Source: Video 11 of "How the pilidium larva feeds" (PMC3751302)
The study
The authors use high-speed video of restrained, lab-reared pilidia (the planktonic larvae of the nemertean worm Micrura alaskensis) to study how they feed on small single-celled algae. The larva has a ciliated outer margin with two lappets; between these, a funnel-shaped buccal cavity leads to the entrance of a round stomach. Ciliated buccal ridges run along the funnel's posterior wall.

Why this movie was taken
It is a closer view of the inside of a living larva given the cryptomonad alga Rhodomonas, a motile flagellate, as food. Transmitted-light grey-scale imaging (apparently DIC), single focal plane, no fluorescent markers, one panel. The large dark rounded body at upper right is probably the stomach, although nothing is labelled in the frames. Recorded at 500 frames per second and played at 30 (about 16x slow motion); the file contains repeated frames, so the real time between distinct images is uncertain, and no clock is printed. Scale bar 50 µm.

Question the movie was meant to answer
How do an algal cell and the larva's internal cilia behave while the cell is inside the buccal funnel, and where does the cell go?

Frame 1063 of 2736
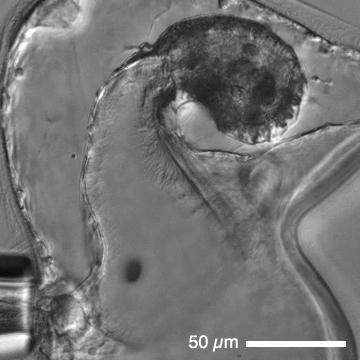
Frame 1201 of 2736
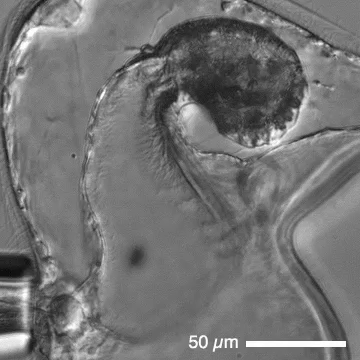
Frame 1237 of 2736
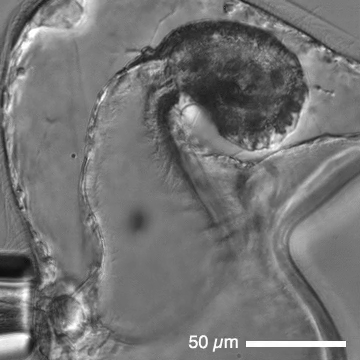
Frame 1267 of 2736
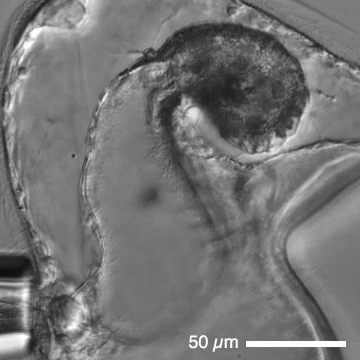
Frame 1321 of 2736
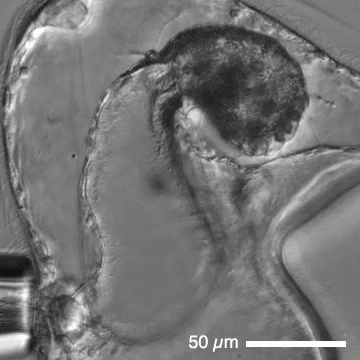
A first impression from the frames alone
Ridge cilia switch abruptly to a fast beat together with a body contraction, while the prey touches neither ridge nor entrance strands. The notes measured 50-60 frames per ridge cycle before about frame 1188 and about 16 after it, with the change made in a cycle or less and no reversal of wave direction. The tissue behind the ridge folds at nearly the same moment. The visible alga is then hovering in open lumen, and its last ridge contact was probably before the jump at about 1010. A simple contact reflex at the ridge therefore does not fit easily. A delayed response, flow or chemical sensing, contact outside the focal plane, or spontaneous activity are all possible. A shared neural command to cilia and muscle is inference.

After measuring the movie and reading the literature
Larva's throat cilia speed up during gulp-like contraction
In one filmed switch, while the visible prey hovered in the open funnel, the worm larva contracted and within about 20 ms its throat-ridge cilia jumped from about 9 to 31 beats per second, an event the authors already described and plotted.

The buccal ridges of a pilidium are two bands of cilia that draw water up the funnel toward the stomach and out of a posterior gutter. The first reader noted that these cilia switch to fast beating as the body contracts, while the alga touches neither ridge nor entrance.

What could not be tested comes first. There is no movie of a switch in an empty funnel and no neural block, so the prey link, the trigger and a shared command remain open.

The observation holds for 1 of 1 whole-ridge switch here. Waves pass at 8-10 Hz until about frame 1180, then at about 31 Hz in the same direction. With about 2 ms per file frame, inferred from the paper's time stamps, tissue leaves baseline at 1176-1181 while the capillary stays still. With bulk motion removed, ridge activity rises from 1181-1186. The two are together or tissue leads by one 10 ms sample. The visible alga hovered in open lumen for about 300 ms and moved at 1191. It is out of focus, so absence of contact is shown in projection only. Earlier it crossed the ridge-tip line and lay at the entrance with the beat still slow.

Video 10 repeats the pairing, about 10 to 31-39 Hz, prey again off the ridge: 2 of 2 measurable switches. Video 9 gave no usable rate, and Video 12 was not measured.

Against a fixed link between muscle and cilia, 3 of 5 tissue shifts in this movie came with no acceleration, one with acceleration of the upper ridge only. Two of those three were in the opposite direction.

The paper already reports the core. Its text gives a 3-5 fold rise with the ridges drawn back simultaneously; Figure 7D plots this very event at about 1.5 s; Figure 6E shows the sibling case; Figure 5 shows a related band switch at capture. I read it as the animal's handling response. A shared nervous command is plausible from known innervation but inferred.

Little is left as new. The fast beat decays with a time constant of about 1.2 s, and two rate regions appear, of which only the upper re-accelerates near frame 2270. This is one larva, and overlapping ridges could explain it. I also tested whether the contraction alone causes the prey's rush: 273 µm/s during it, but 173 and 200 µm/s at other times, so that idea is dropped.

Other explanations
Rivals for the trigger, none tested (rough weights are judgement):
1) A second prey or stimulus at the lappet margin, outside the field. For: body edge moves and a margin outline appears in the lower funnel; Fig. 5 shows lappet and inner-band responses to captures out of focus. Against: no second cell is visible. About 35%.
2) The same cell sensed near the funnel mouth (chemical, flow, contact out of plane). For: prey also off the ridge in Video 10; alga-seasoned beads can be captured. Against: the cell sat there about 280 ms first; no sensor identified. About 35%.
3) Delayed response to ridge contact or to the jumps at about 940 and 1011. For: order in this one event. Against: about 330 ms latency; earlier ridge/entrance contact in projection gave no acceleration; later jumps (about 1561-1579, after 1957) gave none, although the beat was then already raised. About 15%.
4) Spontaneous. No empty-funnel data. About 15%.
Separate rival, artefact (capillary slip, splice, aliasing): capillary still, motion smooth, Video 10 at full rate agrees. Below 3%.

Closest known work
PMC3751302 (opened; source): same movie, same beat jump, same posture change. Left as new: only the contact timing in projection, the 1.2 s decay and the two rate regions, all from one larva. PMC7017327 (opened passages; review): pilidium nerves to marginal and oral bands, ciliary arrests coupled to muscle contraction on contact with food; no ridge acceleration in the passages read. PMC3670813 (opened passages): neuroanatomy of Lineus albocinctus; no behaviour in the passages read. PMC5531833 (abstract only): Platynereis whole-body ciliary arrests; different animal and sign. PMC11412693 (abstract only): pressure-evoked, adapting faster beat in Platynereis; different stimulus.

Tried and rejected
Aliasing, duplicate frames, capillary slip: rejected. Second alga in the lumen: looked for at high gain, not seen.
Contraction alone drives the prey rush: came out mixed, withdrawn. Speed was 273 µm/s in the contraction against 50 at the same height before (though at a different x), but 173 and 200 µm/s occurred outside it; the remaining matched bins were 42-91 at all beat rates. In Video 10 the prey's speed peaks while contraction and fast beat overlap, so they cannot be separated.
Onset order: registered residual leaves it within one sample; Video 10 ridge activity was not registered and is contaminated by tissue motion.
Video 9 segment 2 rate unusable. First speed table used a wrong scale bar, redone. Failed or stopped scripts were rerun. ROIs that wrapped or were noise (gutter wall after 1310; Video 10 right wall after 90 and outer wall) are unused. 7 Hz readings for the upper ridge at 1210-1285 are motion and prey passage, so the upper ridge's own switch time was not measured.

